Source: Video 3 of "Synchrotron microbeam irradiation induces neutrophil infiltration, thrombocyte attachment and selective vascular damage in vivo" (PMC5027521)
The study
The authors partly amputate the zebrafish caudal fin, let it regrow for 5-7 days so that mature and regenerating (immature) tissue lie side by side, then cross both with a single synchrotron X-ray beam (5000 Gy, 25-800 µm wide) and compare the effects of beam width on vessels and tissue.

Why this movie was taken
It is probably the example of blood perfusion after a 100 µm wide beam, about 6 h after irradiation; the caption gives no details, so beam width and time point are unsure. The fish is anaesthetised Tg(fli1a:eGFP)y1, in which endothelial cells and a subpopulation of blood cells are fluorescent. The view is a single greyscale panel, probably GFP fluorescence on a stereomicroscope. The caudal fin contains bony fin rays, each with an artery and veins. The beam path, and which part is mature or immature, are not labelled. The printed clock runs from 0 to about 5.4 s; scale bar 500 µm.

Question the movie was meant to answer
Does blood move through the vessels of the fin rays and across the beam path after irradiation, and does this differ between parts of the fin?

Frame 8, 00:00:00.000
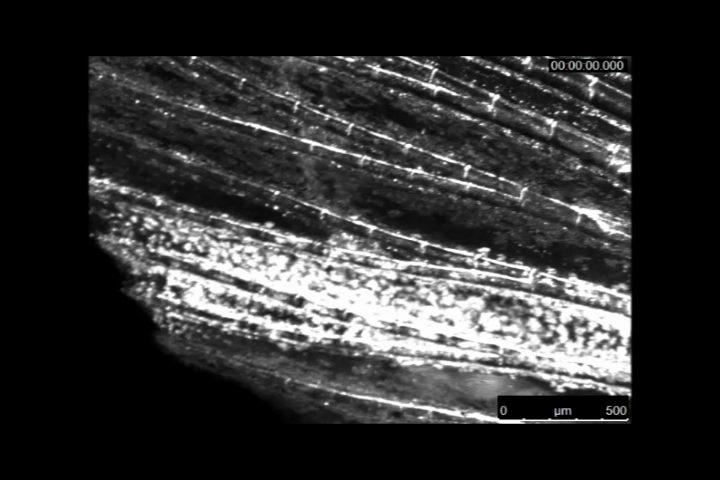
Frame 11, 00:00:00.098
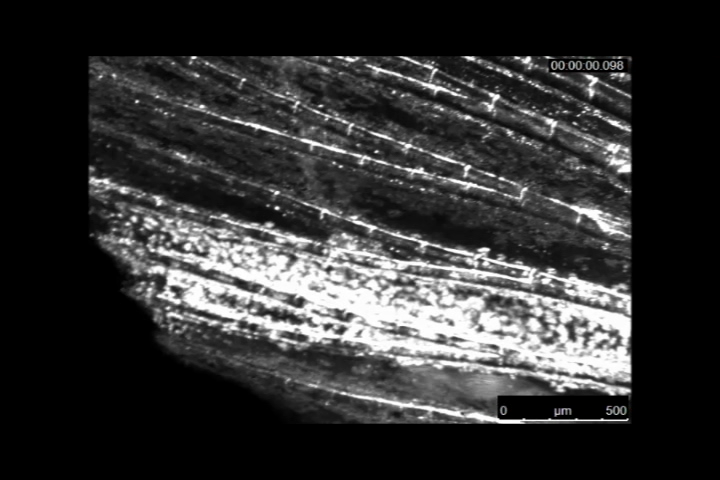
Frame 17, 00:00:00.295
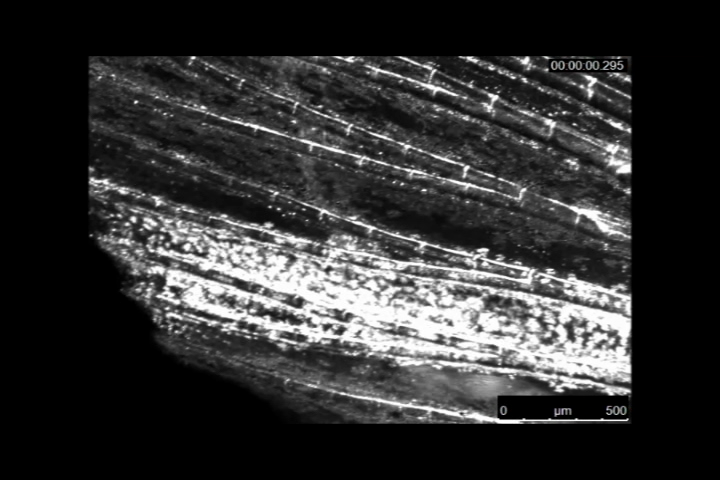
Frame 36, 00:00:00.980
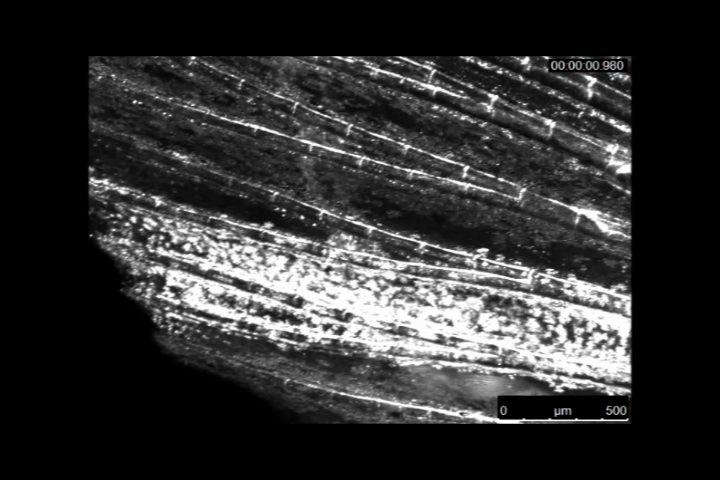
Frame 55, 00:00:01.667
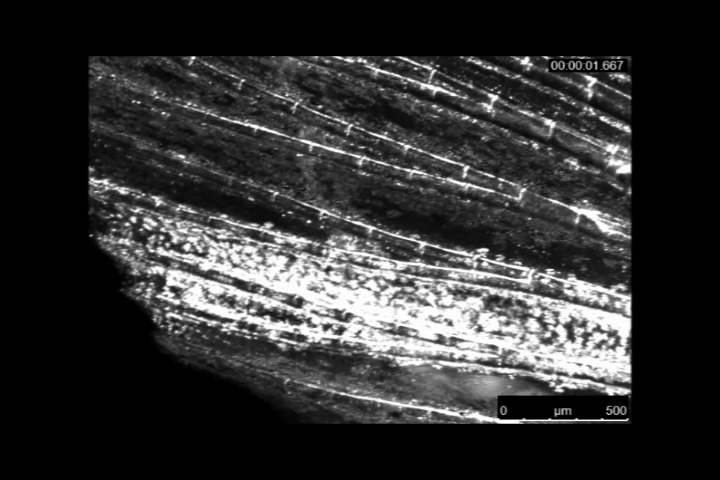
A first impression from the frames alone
The pale strip lines up with a step in the pigment pattern and in a ray edge, as an amputation plane might. Seen: where the strip's line reaches the pigment stripe, the dark pigment-poor wedge under the lower ray ends abruptly. Body-side of that point the bright pigment mosaic extends closer to the lower ray, and a ray edge just inside the stripe shows a small step. Dark ray interiors on the tip side of the stripe also end near this line, giving way to a denser mosaic. Ray edges look thinner and dimmer tipward. Established: pigment pattern and ray bone are rebuilt after fin amputation, so a junction between old and regenerated tissue can leave an offset. About 6 h after irradiation is probably too early for a beam to shift the pigment pattern or a ray. Inference: the strip may be, or coincide with, the amputation plane. If so, blood crossing it shows that mature and regenerating vessels are connected and does not test the beam path, which would lie elsewhere or overlap it.

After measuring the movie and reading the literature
Pale fin strip is not the cut line
A faint pale strip across one zebrafish tail fin, suspected to mark where the fin had been cut and regrown, lies in the half the authors label as uncut and is most likely the visible trace of the X-ray beam.

Untested first: there is no image before irradiation, no unirradiated fin and no beam registration, so the cause of the strip is inferred, and everything concerns one fin.

The first reader suggested that a pale strip, aligned with a step in the pigment stripe and a ray edge, could be the plane where the fin was cut and regrew. Blood crossing it would then say nothing about the beam.

The strip is real, about 60 um wide, and the dark wedge does end in its extension. The rest is weaker. The ray edge inside the stripe, hidden by pigment for a short gap, meets itself within 6 um, near tracing error. Dark patches in the stripe end at scattered positions, and the mosaic edge has larger steps elsewhere. Edges dim tipward, but gradually.

Video 2, at nearly the same scale, contains a labelled amputation line. There 3 of 5 ray edges step by about 22 um, and the tissue beyond is two to four times brighter in its dark parts. At the strip in Video 3, 0 of 5 edges step by more than 11 um. Joints continue at about 200-230 um in two rays, background is equal on both sides, and 11-15 motion tracks are counted on every parallel line, five of them connected across the strip.

Some measurements go the other way. In 2 of 5 edges the step near the strip, though small, is the largest on that stretch; one edge breaks by about 22 um some 180 um body-side; and the step ranges of the two movies overlap. Moving pixels are somewhat commoner body-side.

The paper decides it. Only the ventral half was cut, apart from one contradictory Methods sentence. Supporting information 5 labels this movie mature, 100 um, 6 h, with an irradiation band and no amputation band; Video 2 has both. Supporting information 6 scores a visible 'burnt-in line' for this condition, and the text describes a fine line.

One caution limits the positive claim. The authors' band is vertical and, at mid-height, lies about 150-180 um from the visible strip. It may be schematic, but that the strip is the beam remains likely, not shown. A surface mark, or a beam effect on pigment at the wedge, is not excluded.

Verdict: observation partly confirmed, amputation reading not supported. The authors' use of this movie, blood passing the beam in mature tissue, is not undermined. Interest is low.

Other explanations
1. Amputation plane 5-7 days old (the finding): about 1-2%. For: wedge end, 2 of 5 edges with a local step. Against: uncut half by label, small steps, joints and vessels continuous, same background on both sides, unlike Video 2.
2. Older healed injury unrelated to the study: about 3%. Could explain small steps and the pigment offset; no history given, not testable.
3. Fold, mucus or scratch unrelated to the beam: about 15%. For: patchy, bent, offset from the drawn band. Against: moves with the fin during the pan and crosses several rays; the table scores a visible beam path for this condition.
4. Beam caused the wedge end: about 10%, untested; larger mosaic steps occur elsewhere.

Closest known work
PMC5027521 (opened; the source): same movie; reports the visible beam line in general and labels this fin half and beam; does not point out this strip or the pigment wedge. PMC3484062 (opened): repeated amputation alters the pigment pattern and shifts ray bifurcations, so the reader's premise is sound, but that follows repeated cuts over months, not this half. PMC6971026, PMC4920184, PMC3835681: search results only, not opened. Left as new: only the unexplained pigment-wedge coincidence in one fin, with no evidence of cause.

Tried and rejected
First per-ray step detector jumped between neighbouring ridges, gave 13.5 and 27 um outliers in Video 3, and did not single out Video 2's cut; replaced by a continuous-ridge fit, which finds it clearly in 3 of 5 edges. A single-ray local fit in Video 2 gave 21 um but with unequal slopes. Automated joint peaks included false hits. The motion map shows tracks, not flow direction; the connected-track count depends on threshold. A check failed on an import; a check gave nothing.

